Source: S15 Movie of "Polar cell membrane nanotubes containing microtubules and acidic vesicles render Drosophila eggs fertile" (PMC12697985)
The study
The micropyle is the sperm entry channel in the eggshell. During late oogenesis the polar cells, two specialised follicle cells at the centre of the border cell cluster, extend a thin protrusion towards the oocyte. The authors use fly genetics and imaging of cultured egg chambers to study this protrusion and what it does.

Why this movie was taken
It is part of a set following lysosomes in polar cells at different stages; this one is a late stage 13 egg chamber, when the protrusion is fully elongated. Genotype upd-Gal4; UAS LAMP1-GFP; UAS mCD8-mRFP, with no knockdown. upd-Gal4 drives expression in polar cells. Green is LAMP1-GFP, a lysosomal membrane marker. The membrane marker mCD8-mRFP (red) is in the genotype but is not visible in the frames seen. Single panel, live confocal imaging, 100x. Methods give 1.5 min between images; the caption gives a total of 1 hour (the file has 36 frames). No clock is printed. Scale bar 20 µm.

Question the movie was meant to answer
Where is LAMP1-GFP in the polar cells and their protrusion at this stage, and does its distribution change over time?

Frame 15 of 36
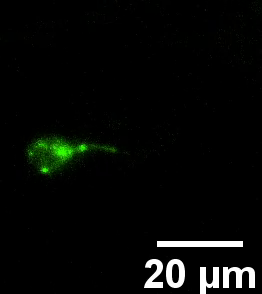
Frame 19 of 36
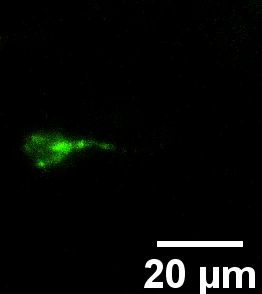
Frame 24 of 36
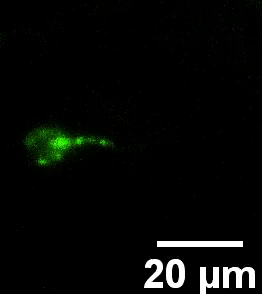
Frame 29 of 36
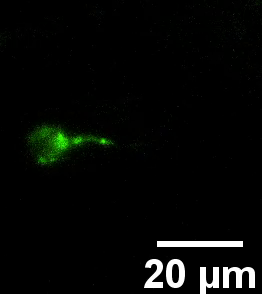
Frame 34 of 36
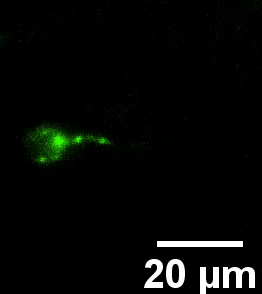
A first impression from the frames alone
A lysosomal patch forms at the end of the LAMP1 thread, slides back toward the cell bodies, then stops and brightens about midway along the protrusion. Seen in frames: from about frame 12-13 the far end of the LAMP1-GFP thread becomes a patch 7-8 µm beyond the neck spot. It shifts to about 5.5-6 µm by frame 20, then stays there while becoming brighter and more compact (frames 24-36), alternating between spot and short streak. The thread beside it does not obviously dim. The earlier notes, using the companion membrane view, place it well short of the tip and find that the protrusion keeps its length over this period. Established: lysosomes move in both directions on microtubules and can be held where tracks end or at tethers. Inference: a retreating lysosomal population meets a fixed holding site (track end, constriction or swelling), where LAMP1 from both sides collects. Net LAMP1 retreat and local capture in a fully elongated protrusion would be unexpected if lysosomes only supplied the tip.

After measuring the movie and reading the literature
Lysosome marker retreats, then gathers midway along protrusion
In one of three control egg chambers examined, a lysosome marker slowly withdrew from the outer half of the polar-cell protrusion while the membrane stayed put, then collected into one stationary bright patch about 11 micrometres short of the tip.

The observation holds for one chamber; it was not repeated in the two other control chambers I opened, and its cause could not be tested.

Movie S14 is the same recording with membrane marker and transmitted light added, aligned to S15 by a constant 2-pixel offset, so LAMP1 could be measured relative to the protrusion. The membrane does not retract: neck to tip goes from 15.1 to 16.7 µm. Against it the LAMP1 front withdraws, from 4.5 µm behind the tip in frame 1 to 8.5 µm in frame 20, then stops. A patch at the end of the thread moves from about 9 to 10.6 µm behind the tip between frames 14 and 20 and rests at about 11 µm.

LAMP1 in the outer protrusion falls 60% while its membrane signal ends unchanged; LAMP1 at the patch rises more than threefold from frames 9-12 to the end and doubles relative to membrane. Focus or drift cannot easily do both, though early focus did shift. Some measurements complicate this: red at the patch rises in step with green, in a proportion like that at basal cell-body spots, so it may be organelle-borne or bleed-through; and the outermost signal recovers slightly after frame 28.

The interpretation is partly supported. The outer loss could supply most of the patch up to about frame 20, but not later growth. Total thread signal then rises 38% without dimming on the cell-body side, so later supply probably comes from the cell bodies: withdrawal, then feeding from behind, rather than capture from both sides at once. A fixed holding site is inferred. By eye, the patch rests near where the walls of the micropyle cone meet; clustering at a chance position is not excluded. The slow net rate argues against simple motor runs.

Elsewhere, S12 has an outer patch from the start that neither slides nor keeps growing. S16/S17 has a bead near the cone that may brighten, without retreat. So a patch is seen in three of three control chambers, the retreat in one of three.

The paper describes puncta 'extruding from the protrusion tip towards the oocyte' here and accumulation near the tip with back-and-forth vesicles. Fig 8 stills show the change unmeasured, and the patch is far from the tip. Lysosome stalling in thin processes is known in neurons. What is left is a new instance, in one chamber, that qualifies the tip-delivery account for that chamber.

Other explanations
1. Drift or contraction. For: image shifts left and up; one DIC box moves about 6 px. Against: membrane tip and neck nearly still in f13-20 (about 1-2 px) while the patch moves 8-9 px. 0.05.
2. Focus change. For: DIC walls sharpen in early frames; mRFP dips at f9-12. Against: outer mRFP ends as bright as it began while outer LAMP1 falls 60%; patch width constant. Sole cause 0.08; distorts early intensities, likely.
3. Local swelling only. For: mRFP at the patch rises in step with LAMP1. Against: LAMP1/mRFP doubles; red excess per green excess at the patch (78-88 per 146, 0.5-0.6) resembles basal cell-body spots (43-63 per 87-121, about 0.5), so the red may be organelle-borne or bleed-through. The neck bead gives a lower ratio (32 per 168), on a steep background. 0.1 as sole cause.
4. Fusion or clustering at a chance position, no special site. Not excluded; 0.4.
5. Slow retraction of contents with the cell bodies, which moved about 1.5 µm further from the tip, mainly f1-13. Contributor to the early phase 0.25; does not explain f13-20.
6. Culture or phototoxic decline. Not excluded; 0.15.

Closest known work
Nearest opened: PMC12697985 (source), same chamber; reports accumulation near the tip and back-and-forth vesicles. Left as new: a measured net retreat relative to membrane and a growing patch 11 µm short of the tip, in 1 chamber.
PMC6669925 (opened): LAMP1-eGFP lysosomes stop, reverse or anchor at F-actin patches in dendrites. Same: local stopping in a thin process. Differs: neurons, fast sampling, actin marker.
PMC8748971 (opened): in JIP3-KO neurons LAMP1-GFP-filled axonal swellings form and resolve over hours. Same: focal accumulation. Differs: mutant axons with microtubule disorganisation.
PMC3585007 (abstract only): Jip3 in retrograde transport of active JNK and lysosomes.
PMC8938451, PMC8938454, PMC9452499 (abstracts only): ARL8/RUFY3 dynein-driven lysosome return.
No other paper on lysosomes in the polar-cell protrusion was found in 6 searches.

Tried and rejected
Drift, membrane shortening, saturation and bleaching as full explanations. Equal feeding from both sides throughout: rejected, outer loss nearly stops after about f20. Repeat in S12, against: distal patch present at f1; front goes only from -15 to -19 px relative to a DIC landmark over 29 frames; peak 103, 112 (f13), 74 (f29); distal 25-px sum 14100, 20077 (f21), 16688, a transient rise. S17: protrusion sum 70-88k in f1-5 and 111-140k in most of f13-20 (179k in f15), but f6 read 225k because the automatic neck position jumped, so growth is only suggestive; no retreat seen. One S17 frame failed in the kymograph trace, which was not used.

